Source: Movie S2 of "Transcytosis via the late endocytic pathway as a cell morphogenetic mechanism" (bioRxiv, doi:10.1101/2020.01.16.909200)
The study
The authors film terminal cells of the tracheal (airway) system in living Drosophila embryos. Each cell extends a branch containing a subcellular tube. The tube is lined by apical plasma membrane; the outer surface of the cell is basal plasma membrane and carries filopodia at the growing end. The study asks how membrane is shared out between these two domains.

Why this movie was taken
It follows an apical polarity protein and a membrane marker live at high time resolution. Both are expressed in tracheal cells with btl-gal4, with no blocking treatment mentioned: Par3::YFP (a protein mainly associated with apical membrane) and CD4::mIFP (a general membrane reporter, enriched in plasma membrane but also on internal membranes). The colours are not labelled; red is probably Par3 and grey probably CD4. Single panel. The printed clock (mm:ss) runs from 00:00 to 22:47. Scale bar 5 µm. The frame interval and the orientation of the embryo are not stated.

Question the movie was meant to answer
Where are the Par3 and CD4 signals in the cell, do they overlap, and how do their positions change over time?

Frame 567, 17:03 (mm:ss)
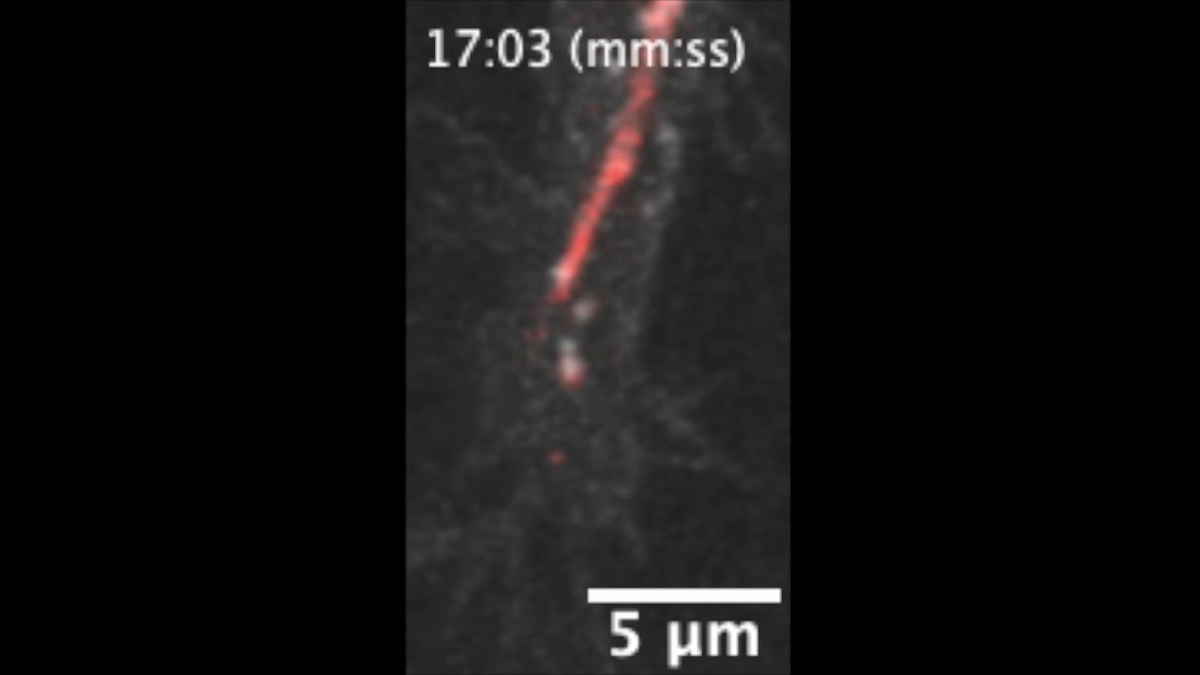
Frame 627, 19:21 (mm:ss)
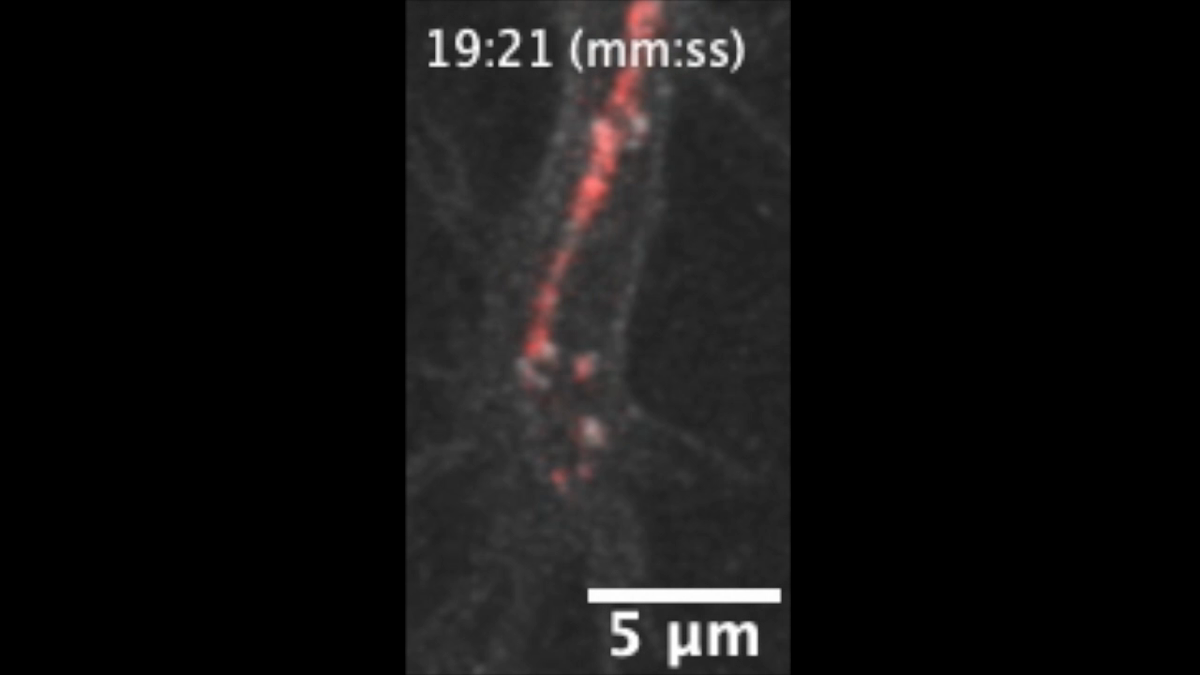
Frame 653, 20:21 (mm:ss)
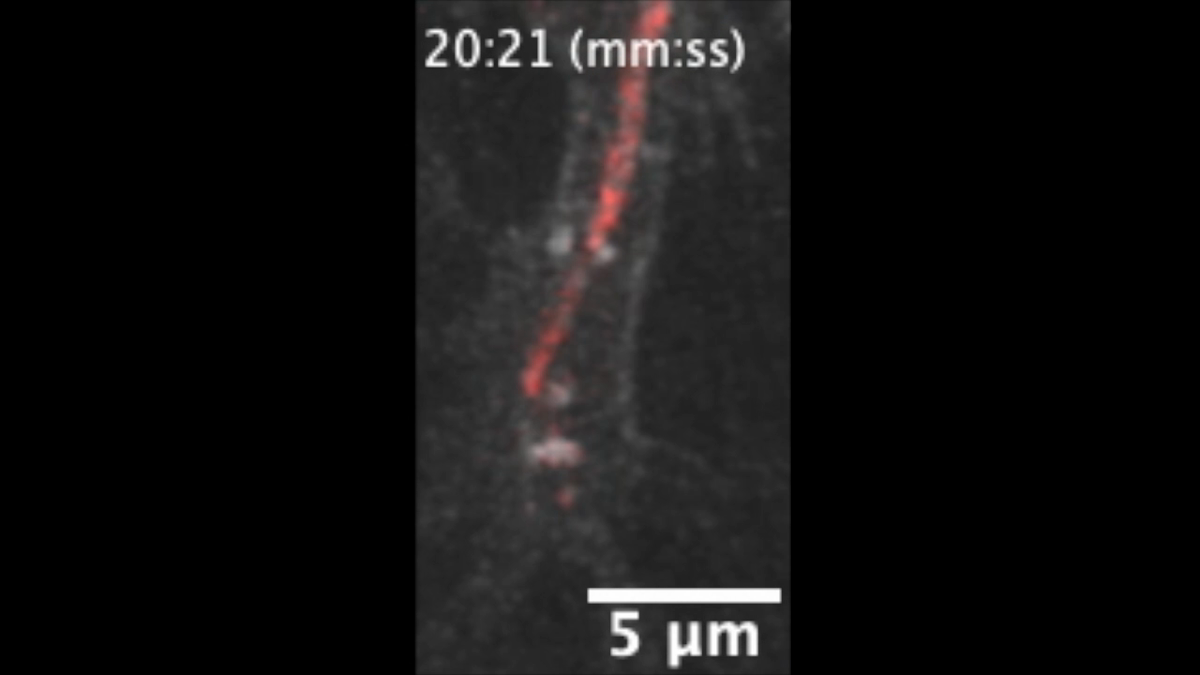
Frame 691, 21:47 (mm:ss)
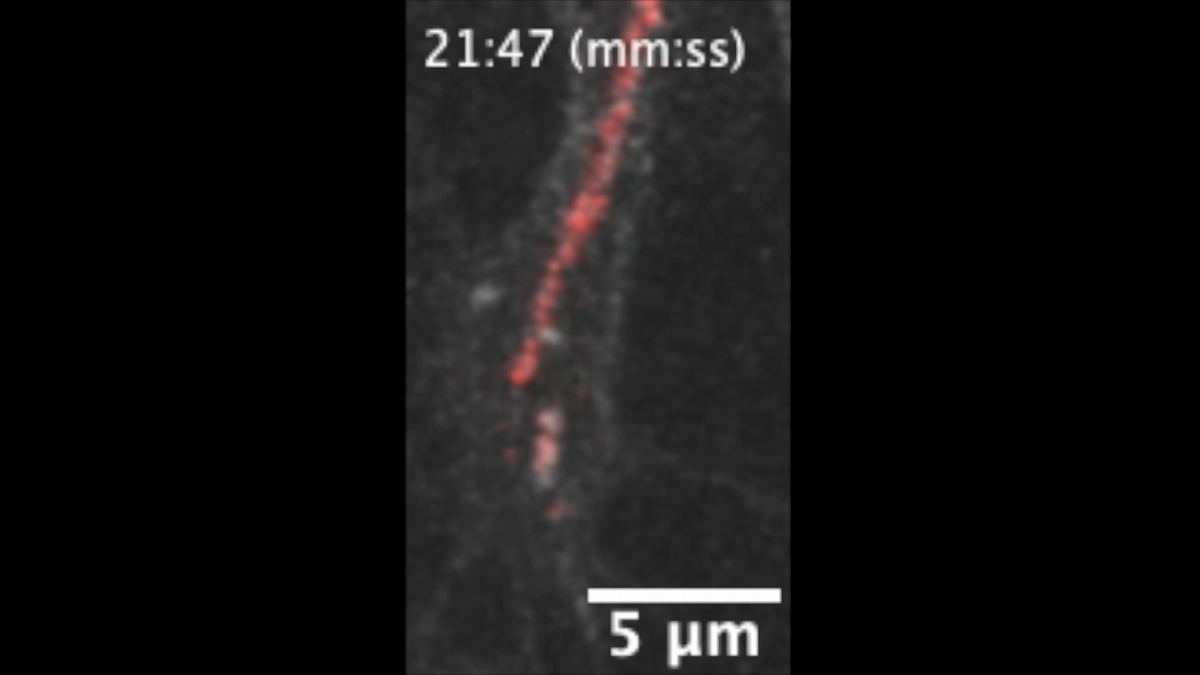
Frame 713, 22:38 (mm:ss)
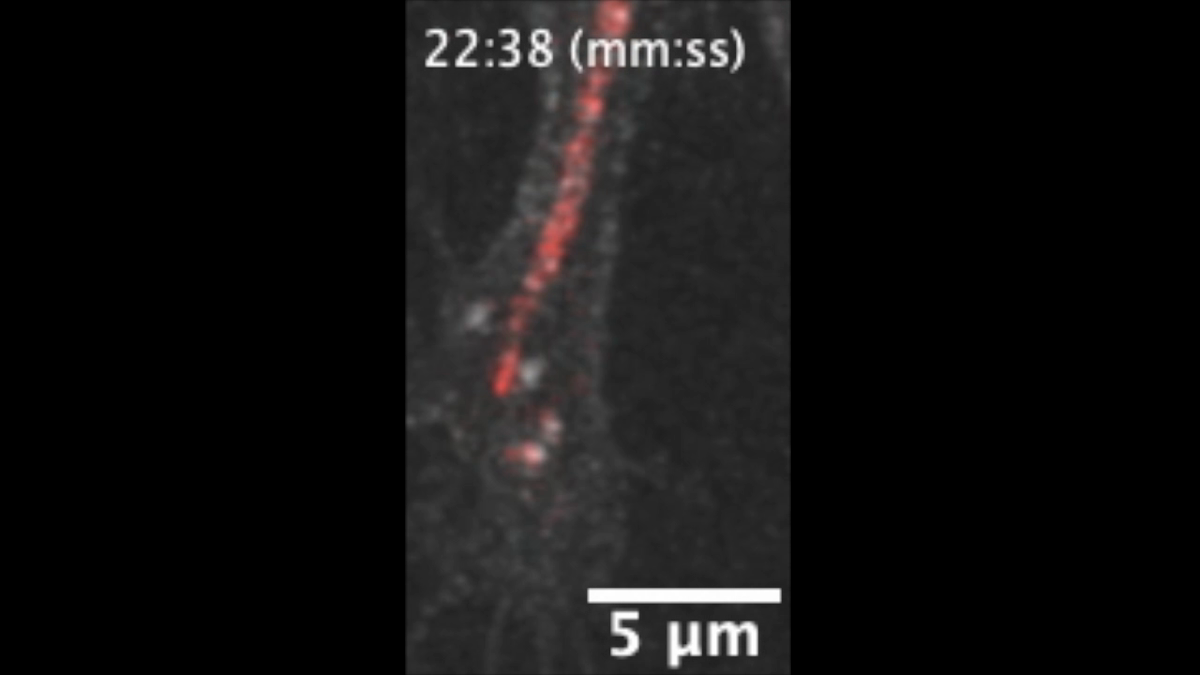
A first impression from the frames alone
A CD4 hook at the tube tip appears to round up, leave and join the body ahead. Seen: a CD4 hook caps the tip at 19:21, and a rounded CD4 punctum lies just ahead at 19:29. By 20:04 a CD4 punctum lies beside the body, and by 20:21 the body is one broad structure. By 20:47 it is again several lobes, so full fusion is doubtful. Known: endocytic carriers can form as invaginations that pinch off. Inference: the tube tip could be a local site of apical endocytosis feeding the body, even though this is where the tube must lengthen. The tube gains almost no real length in this period, so uptake and growth might alternate.

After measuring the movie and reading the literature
Membrane spots at a tube tip: budding unproven
In one event in one cell, bright membrane spots form a hook around the end of a growing airway tube, but similar spots were already at the tip for about 45 seconds and the images are too far apart to show whether one broke off and joined the cluster ahead.

The test that would settle this, following one bud in three dimensions, cannot be run: the file holds one projected image per 8.6 s. What follows concerns one event in one cell.

The airway tube ends in a Par3-bright tip, with CD4- and Par3-bearing bodies a micron or two ahead. The first reader saw a CD4 hook on the tip at 19:21 that seemed to round up, leave and join those bodies.

The hook is real. Three CD4 maxima curve round the tip, 6 to 13 robust SDs above the cell field. One is clearly separate; the other two are only shallowly divided. One step later a punctum lies 0.62 µm from the tip.

Its origin at the tip is not shown. CD4 puncta lie within 0.75 µm of the tip at 6 of 6 times from 18:38 to the hook. Over 18 hand-marked images the tip has a punctum in 7, against 10 for a point 1.2 µm ahead and 11 for one 1.2 µm to the right. In this stretch the tip is one part of a crowded zone, not a favoured spot.

Some measurements favour the first reader. The two lower lobes together hold 15,775 units, against 10,492 and 13,312 for the puncta in the next two images, so one compact object leaving the tip is possible. In one of six linking settings it reaches the body with probability 0.56. In the others the figure is 0.02 to 0.41, with large shares lost or ending in a separate punctum. The broad body at 20:21 is lobed again by 20:47, so fusion is not established.

Contact without visible budding is seen elsewhere. In this movie puncta come close under the tip and are ahead of it again between 495 and 515. In Movie S7 a punctum that already looks free reaches the tube end at 713-717 and is away at 721. These are single examples read by eye.

The likeliest account, at about 65%, is mobile CD4 endosomes touching or projected onto the tip. Budding keeps about 22%. Endosome identity, contact in depth and the direction of membrane flow are untested here.

The broader idea belongs to the authors. They conclude that CD4 bodies are endosomes arising from apical membrane and cite this movie for Par3 leaving the tube; Fig S1E shows CD4 puncta at the tip; Fig S6C-D shows CD4 endosomes coming together near the tube; Fig 8 draws apical endocytosis feeding a sorting body. The published version, the nearest paper I opened, adds more endocytic events on apical than basal membrane. What remains is a preference for the extreme tip, without support here. Alternation of uptake and growth is untested, because drift-corrected length failed.

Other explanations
1. True apical budding at the tip (about 22%). For: a single punctum under the tip right after the hook, intensity of the lower lobes compatible; the paper's conclusion that CD4 endosomes arise from apical membrane; more endocytic events on apical than basal membrane in the published version. Against: no puncta-free tip beforehand, low Par3 in the lower lobes, ambiguous linking, no enrichment at the tip over neighbouring points. Low Par3 is weak evidence, since only about half of CD4 vesicles carry Par3 (Fig 6I).

2. Endosomes delivering or recycling membrane to the tip (about 8%). For: spots return close to the tip; the model includes apical recycling. Against: no loss of CD4 into the tube was measured.

3. Pure projection or channel-timing coincidence, with no contact (about 5%). Not excluded, because only projected images exist. Noise and repeated frames are excluded.

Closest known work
PMC7429744 (passages opened), the published version of the source. Same: Par3 leaving the tube in this movie, CD4 vesicles arising near the tube and moving distally, apical endocytic events, bulges after dynamin block. Left as new: only the notion that the extreme tube end is a site of budding, which this event does not establish.

Gervais & Casanova 2010: cited there for the earlier Par3 observation; not found by search, not opened.

PMC5931541 (abstract only): C. elegans seamless tube, AFF-1 in scission of basal endocytic compartments; other organism and membrane.

PMC10564452 (abstract only): receptor-dependent uptake of luminal proteins in fly airways; no tip event in the abstract.

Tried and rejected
Automatic tip detection failed twice: errors up to 4.4 µm, and over 18 parameter settings the best put only 44% of tips within 0.4 µm. All its whole-movie counts are discarded, including 57 of 151 and 82 of 145 tip contacts and the favourable 29 of 30 contact onsets with a punctum nearby one step earlier.

The tip marks used were placed by eye on Par3 images at 18 neighbouring times, which are not independent.

Tube length: the raw tip moves from y 358 to 392 (about 0.9 µm) between 627 and 653, but image registration was inconsistent (shifts up to 35 px), so "almost no real length" is neither confirmed nor refuted.

The linking model was not validated on a known bud, since none was found. It shows ambiguity only.

My earlier statement that unequal intensity argues against one object rounding up is withdrawn; it depended on including the lobe on the tube.

